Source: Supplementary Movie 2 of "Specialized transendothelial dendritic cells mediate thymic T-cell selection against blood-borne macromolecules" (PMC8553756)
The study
The authors graft embryonic mouse thymi under the kidney capsule of recipient mice and, weeks later, image the graft in the living, anaesthetised animal by multiphoton intravital microscopy, to study thymic dendritic cells (DCs) and the interface between thymus and blood.

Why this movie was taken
It is part of the basic description of DC behaviour in the grafted thymus, 18 h after fluorescently labelled splenic DCs were injected intravenously. Green: endogenous (resident) DCs; in these experiments they carry CD11c-YFP, from a 1:1 mix of CD11c-YFP and wild-type bone marrow, so only some resident DCs are visible. Red: transferred DCs that have homed to the thymus, labelled with CM-TMR. Magenta: lumen of blood vessels, filled with Qtracker 655. Other cells are unlabelled. Single panel; each frame is a 3D view of a stack covering 30 µm in depth, one every 18 s, for about 20 min (clock printed in the frames). Scale bar 50 µm.

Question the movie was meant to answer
How do resident and transferred DCs behave in the thymus at this time after transfer?

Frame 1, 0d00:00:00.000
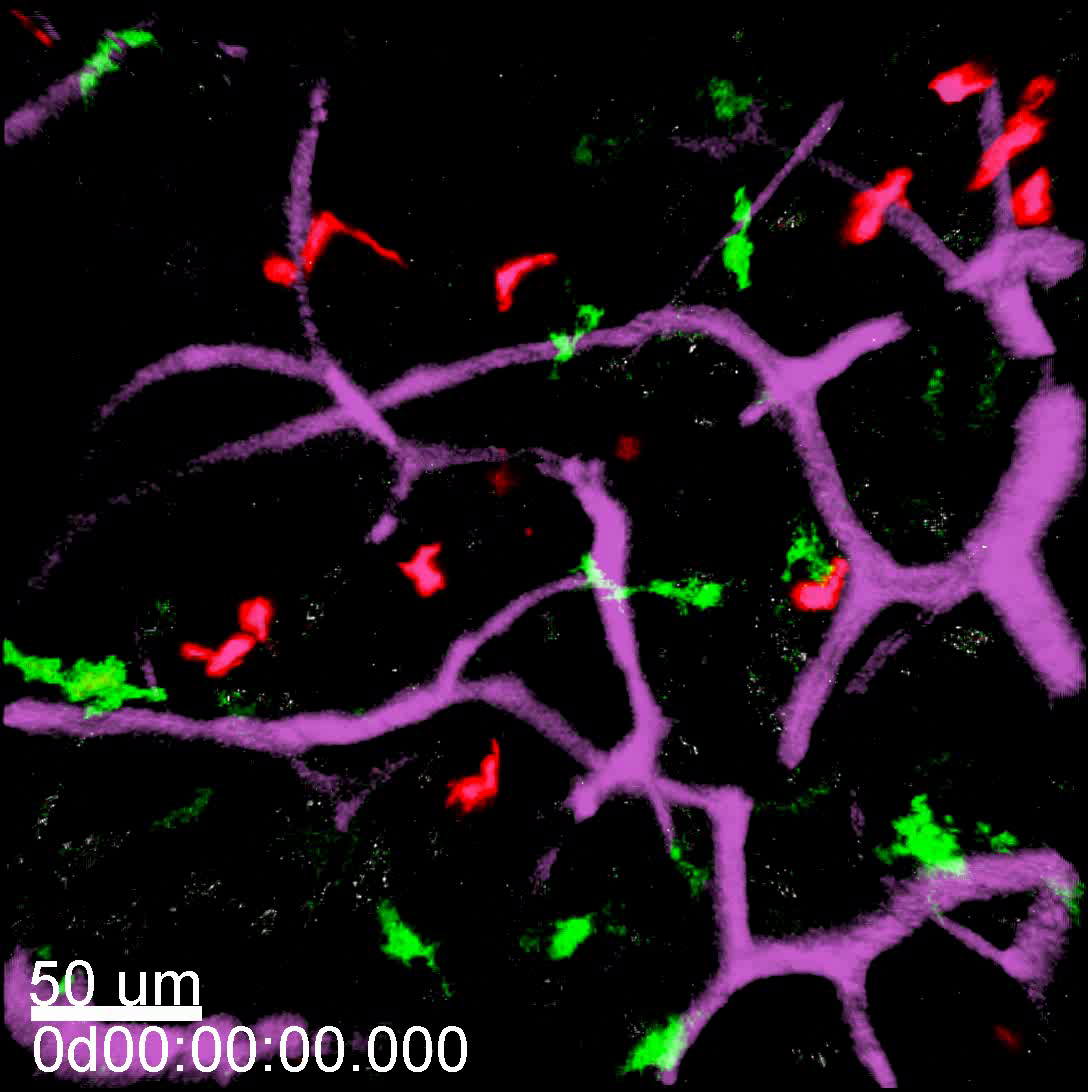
The grafted thymus is a working organ fed by the host's blood, and its dendritic cells display self-antigens to developing T cells so that self-reactive clones are deleted or diverted into the regulatory lineage. The unlabelled space between vessels is probably packed with thymocytes and stromal cells. From other work, some thymic DCs sit against vessels and capture blood-borne antigen, while others arrive from the circulation carrying peripheral antigen. The movie asks whether residents and newcomers behave alike.

Qtracker fills a branching network of capillaries and wider vessels, so the graft is perfused. CD11c-YFP residents are irregular and ramified, and many lie along vessel walls; one between two vessels stretches a long process to a vessel, a shape suited to sampling, though no uptake is shown. At 18 h, CM-TMR-labelled DCs are mostly smoother and compact or elongated, and one trails a thin process. Several lie well clear of any filled lumen, so these have probably already left the blood and entered the parenchyma. Others gather around vessels, including a group near one junction, and could be recent arrivals or cells retained there. One newcomer abuts a resident DC beside a vessel branch, although overlap through 30 µm of depth cannot prove contact. Elongated shapes suggest crawling, but motility cannot be judged yet.

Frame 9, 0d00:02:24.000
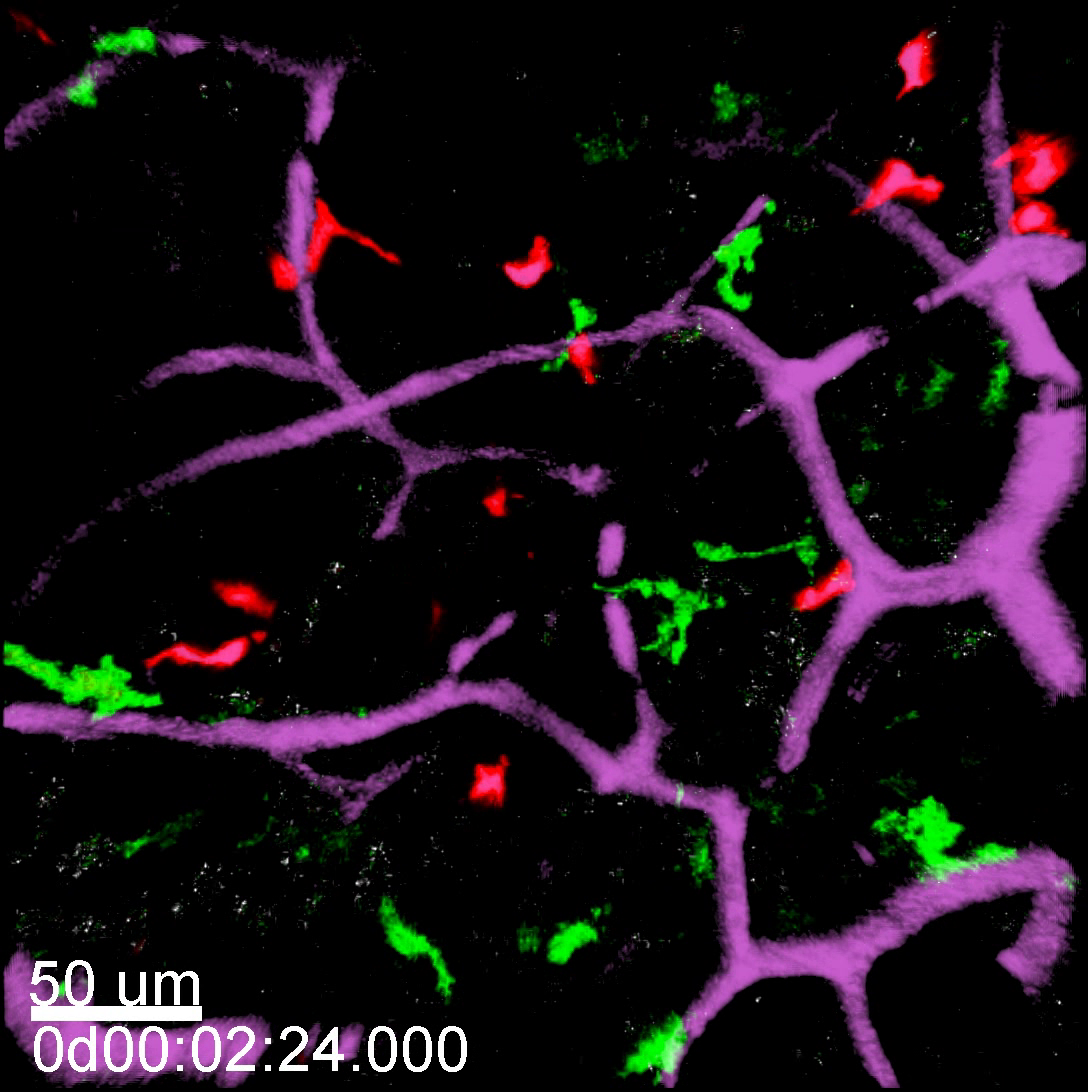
Resident and transferred DCs are both active, and a few newcomers crawl while most cells of either kind remodel around fairly fixed positions. One CM-TMR-labelled cell travels about 29 µm in 2.4 min from the parenchyma to the main vessel, ending beside or over a resident DC. That is roughly 12 µm/min, typical of amoeboid migration driven by actomyosin. Another moves away from the vessel end at the upper cluster, so vessel proximity need not mean retention. The newcomer with the thin process barely moves.

Among residents, the cell beside the large branch stretches into a process about 35 µm long, leaving a gap from the newcomer it abutted, so any contact there was probably brief. The resident between the two vessels fans out new branches yet keeps a process at the vessel, and another extends along its capillary, consistent with probing.

Perfusion is not smooth. Qtracker-free gaps open in the central capillary, and one enters near its upper end and shifts several µm along it, while a gap in the right branch of the main vessel creeps about 7 µm toward the junction. Unlabelled blood cells lodged in the lumen would fit, though small depth changes may add to it.

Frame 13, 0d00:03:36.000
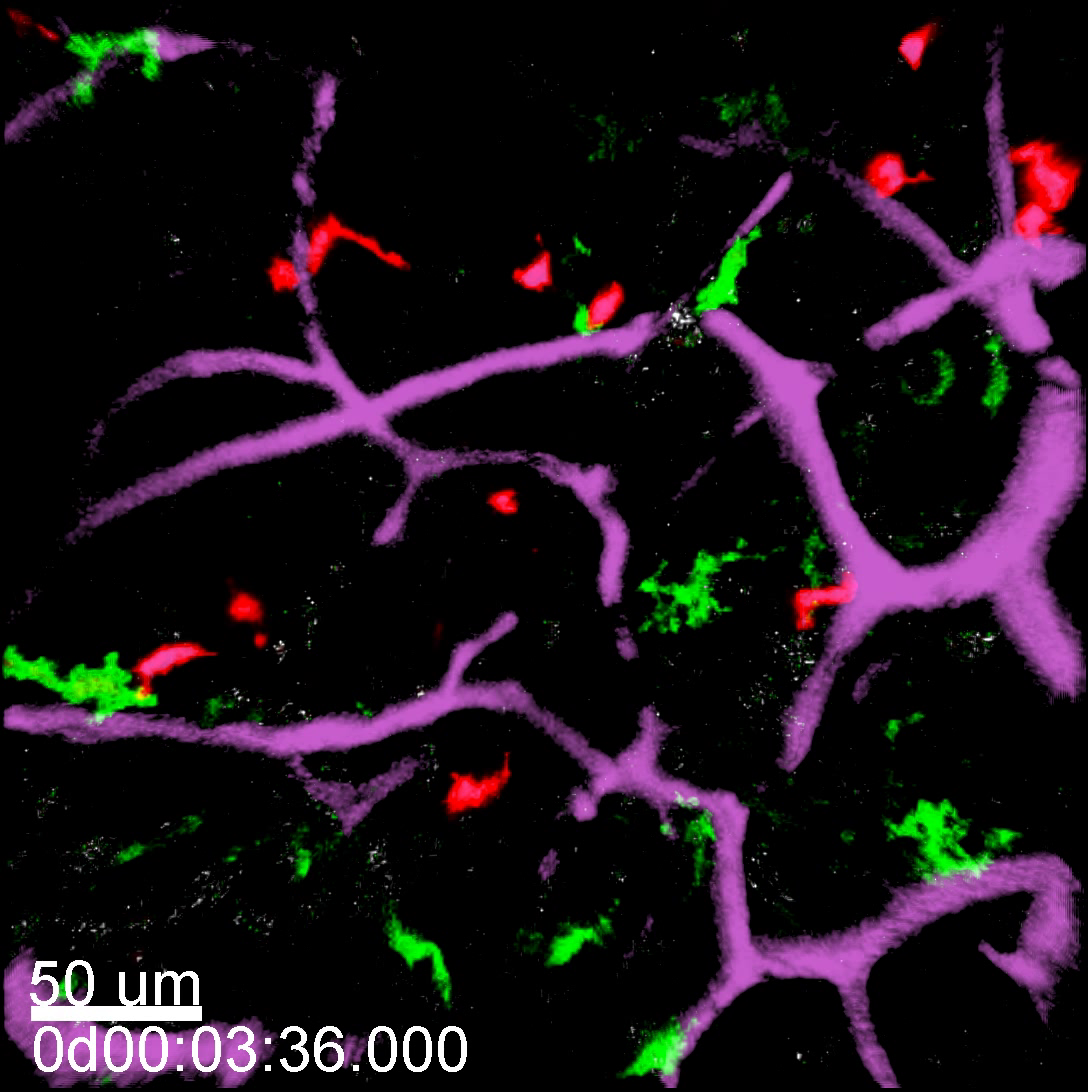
Resident DCs probe by extending and withdrawing processes, and these vessel contacts last only minutes. The branched CD11c-YFP cell between two vessels loses the process it held at the capillary while sending a branch the opposite way. The long process beside the large branch thins, breaks up and largely disappears from view, through retraction or loss from the imaged depth. Where its inner end lay, the branched cell's new arm now reaches, so which cell owned it is uncertain. Another resident uncurls along its side capillary.

Among newcomers, the crawler now crosses the main vessel, moving about 16 µm over a resident and settling alongside it on the far side, presumably by crawling around the wall. A second pulls in its rear and advances about 10 µm until its tip meets or overlaps a large resident beside a vessel. Either meeting might allow antigen exchange, but none is shown. The newcomer at the vessel junction bends sharply with one end still at the vessel, suggesting adhesion there.

Gaps in the Qtracker column travel along three vessels at once: about 32 µm down the central capillary in 72 s, and along the main vessel and its right branch toward their shared junction. Such directed travel points to slow plugs of unlabelled blood cells, so flow in these segments is probably nearly stalled.

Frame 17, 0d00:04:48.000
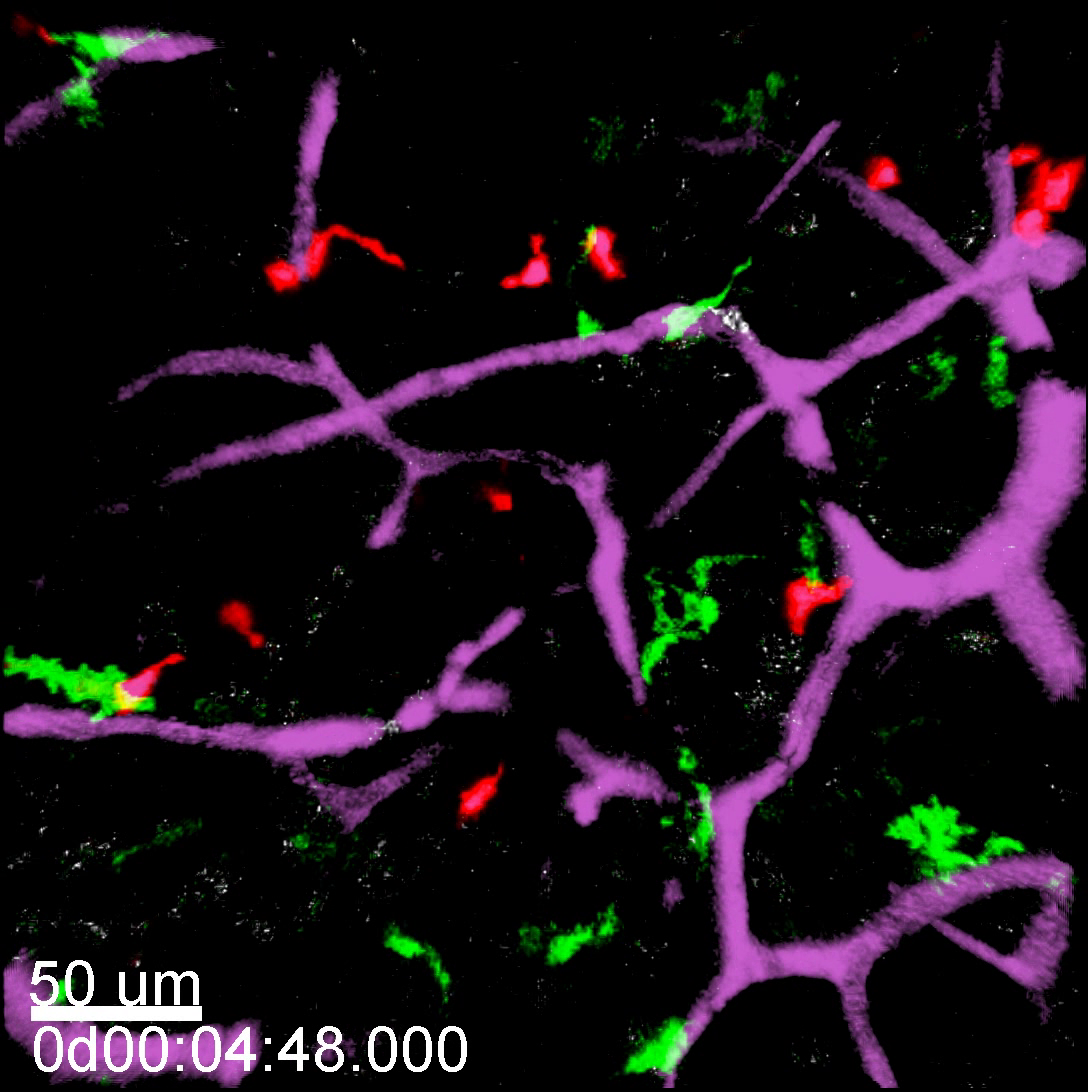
Resident DCs can also travel, which qualifies my earlier contrast with the newcomers. The CD11c-YFP cell on the side capillary moves its body roughly 13 µm onto or over the main vessel, drawing out a thin trailing process. Amoeboid crawling along the vessel wall is the likely mechanism. The branched resident keeps probing: a fine process toward the capillary comes and goes, then a thicker arm extends to, or very near, the edge of a dye-free stretch of that capillary.

DC encounters differ in duration. The newcomer paired with a resident above the main vessel moves about 15 µm away, while a resident strand spans the same path. The strand then fades, leaving a foot at the vessel and a tip overlapping the newcomer, so contact may have been renewed. By contrast, the newcomer at the large vessel-side resident pulls in its rear and increases its overlap, perhaps a firmer contact. The newcomer at the vessel junction remains anchored while its free end broadens.

Just where the resident reaches the main vessel, a dye-free gap holds granular material visible in every channel, and this slides about 15 µm along the lumen's course in 72 s. It is probably a slow intraluminal plug of unlabelled cells; the resident's arrival beside it may be coincidence.

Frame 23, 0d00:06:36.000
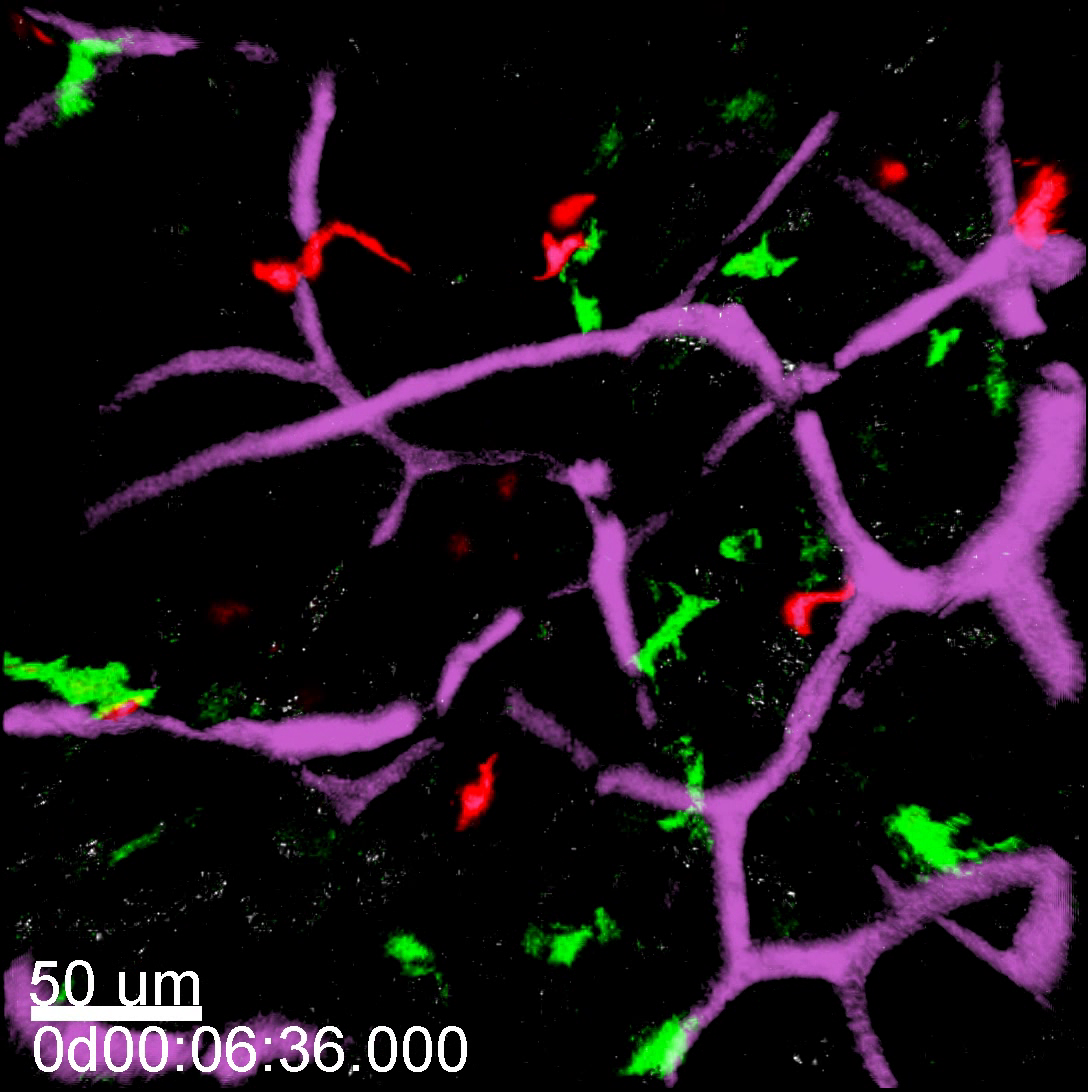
Resident and transferred DCs change partners quickly, and a resident can leave a vessel as readily as it reached it. The CD11c-YFP cell on the main vessel pours its body into the thin process I called trailing, so that process became its front. It travels about 25 µm in under two minutes, then spreads short arms in the parenchyma. Below, the branched resident condenses into a bar still touching or nearly touching the capillary.

Above the main vessel, the resident strand reappears between its foot and the upper newcomer, which then withdraws while the second newcomer moves in beside the tip. The newcomer at the large vessel-side resident shrinks to a sliver between resident and vessel, perhaps by squeezing beneath or leaving the stack. The newcomer anchored at the vessel junction stays put.

Two Qtracker-free gaps converge on the upper junction, one along the main vessel with its granular material and one up the large branch, which covers about 22 µm in 54 s. Both vessels then refill within a few frames, the main segment in a single 18 s step. Stationary DCs nearby keep their outlines meanwhile, so slow plugs of blood cells that then clear explain this better than a depth shift. In native mouse thymus, by contrast, blood averages about 170 µm/s (PMC11293686).

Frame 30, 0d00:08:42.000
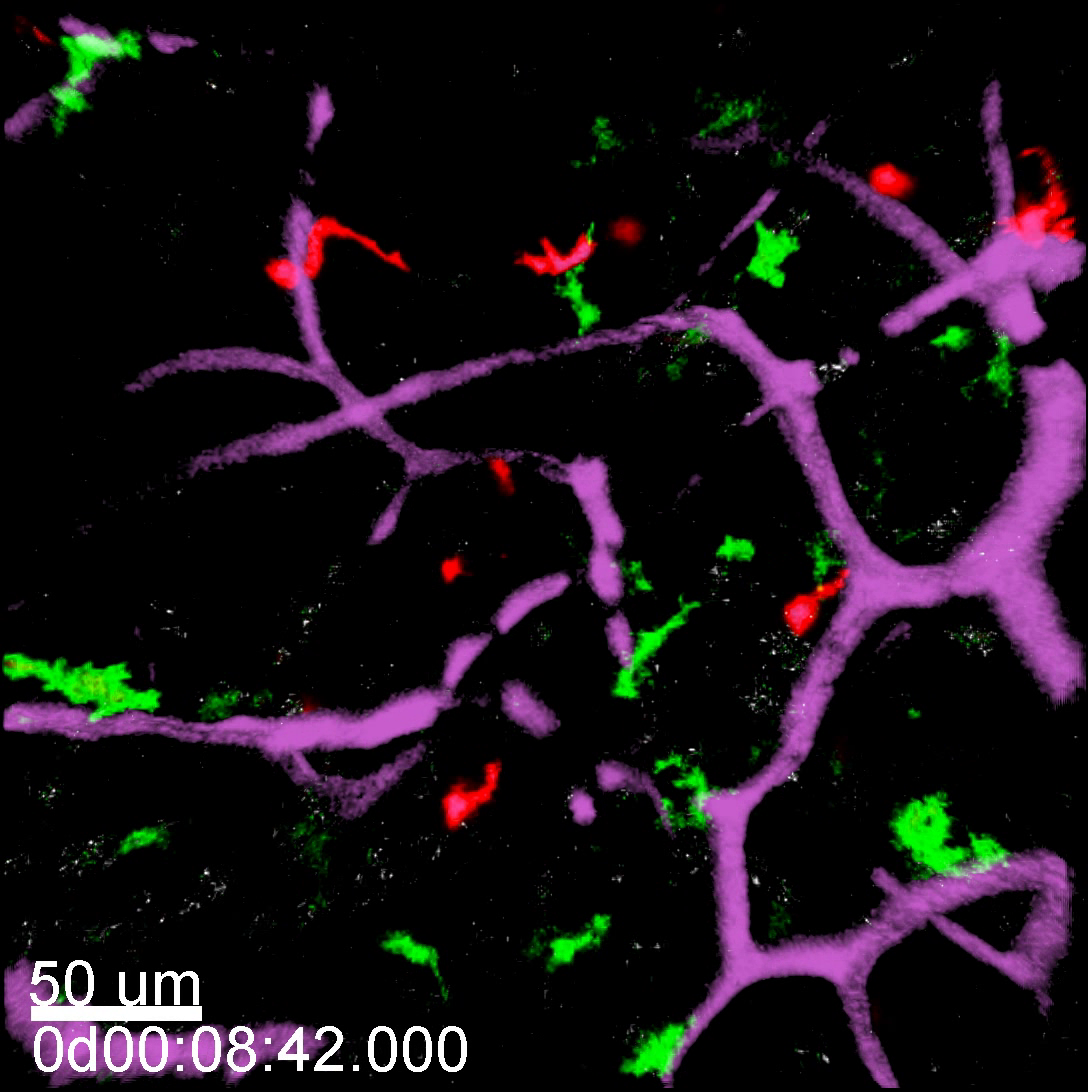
Resident DCs switch between crawling and probing. The CD11c-YFP cell that left the main vessel now stays within roughly 5 µm, sends an arm up to touch or overlap the neighbouring capillary, and withdraws it within about 36 s. Its contact is thus far briefer than that of the branched resident, which slims but keeps one end at or near its capillary while throwing out a short-lived loop. The large resident on the lower-right vessel gathers a second lobe against the wall. Such reach and retraction probably reflects actin turnover; antigen capture is not shown.

Some associations last. Above the main vessel, one newcomer spreads sideways yet stays with the resident's tip for over two minutes. The upper newcomer dims behind it, and a faint cell then emerges about 17 µm away beyond the tip, probably the same cell passing at another depth. The junction newcomer gathers its body into a bulb while keeping a tether to the vessel, supporting adhesion there. The sliver beneath the large left resident disappears, hidden or out of the stack; engulfment cannot be concluded.

In the central capillary a Qtracker-free spot drifts only about 10 µm in 2 min, and a gap with granular material starts along the right branch, both consistent with slow or stalled blood cells.

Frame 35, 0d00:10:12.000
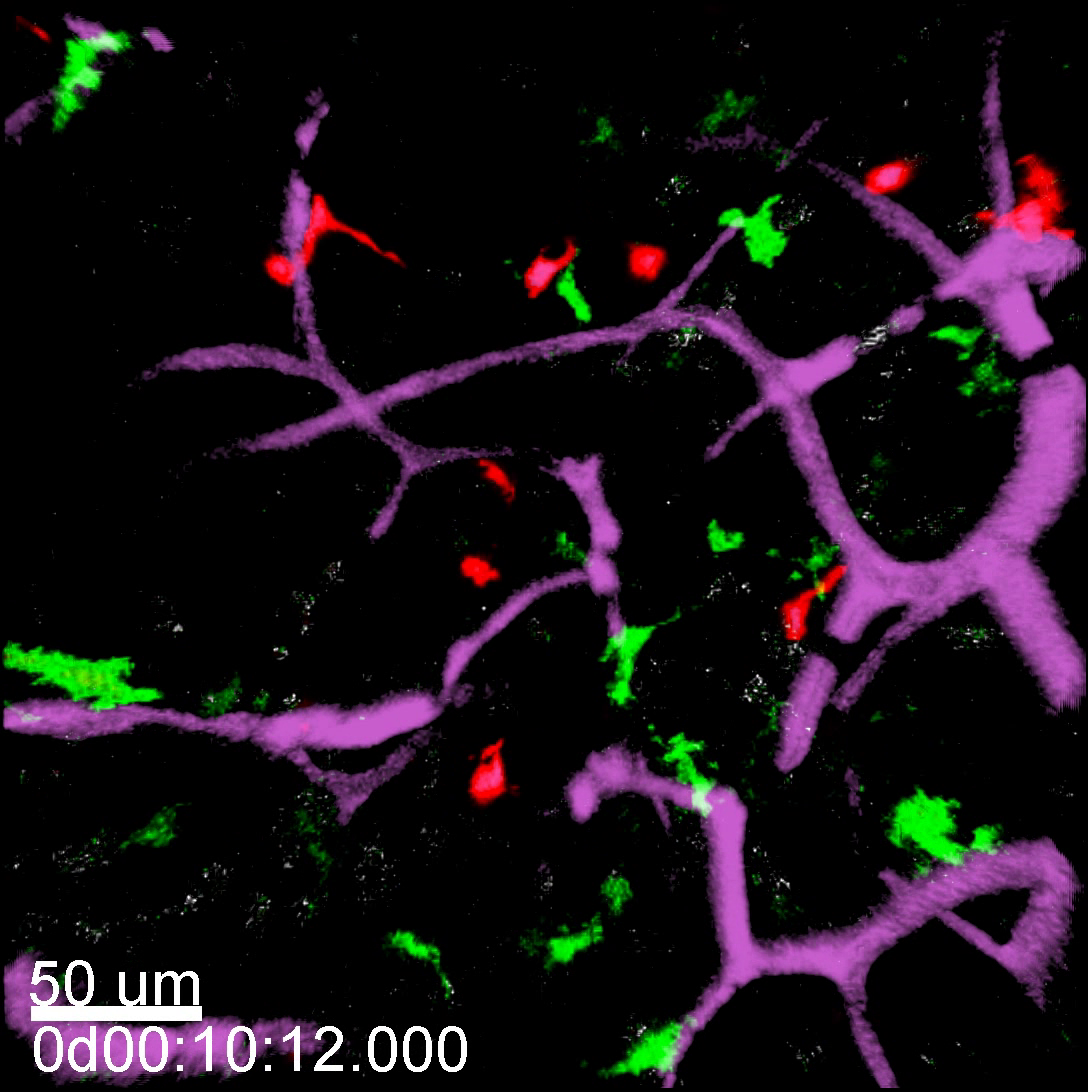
Resident DCs keep crawling and return to vessels they have recently left. A small, dim CD11c-YFP cell passes from one side of the central capillary to the other, about 20 µm in 90 s, spreading on both sides midway, presumably crawling over or under the wall. The resident with the brief arm contact reaches its neighbouring capillary again and stays at or over its end for at least 36 s. The branched resident gathers its body against the lower end of its capillary's filled stretch while its free arm thins, and the resident at the vessel bend condenses onto the wall. Repeated visits suit sampling, but no uptake is shown.

Below the main vessel, a newcomer draws its rear into its front and advances about 8 µm. Above it, the spread newcomer rounds up as the resident's strand shortens, so that association loosens, while the faint cell beyond the strand brightens into a rounded newcomer. The junction newcomer keeps its tether, still overlapping a resident.

In the right branch, the dye-free plug advances about 20 µm in 90 s with granular material following, and a new gap in the large branch shifts about 10 µm. A parallel vessel fills at the same time. Rerouted flow around slow plugs would fit, though the parallel vessel could also have risen into the imaged depth.

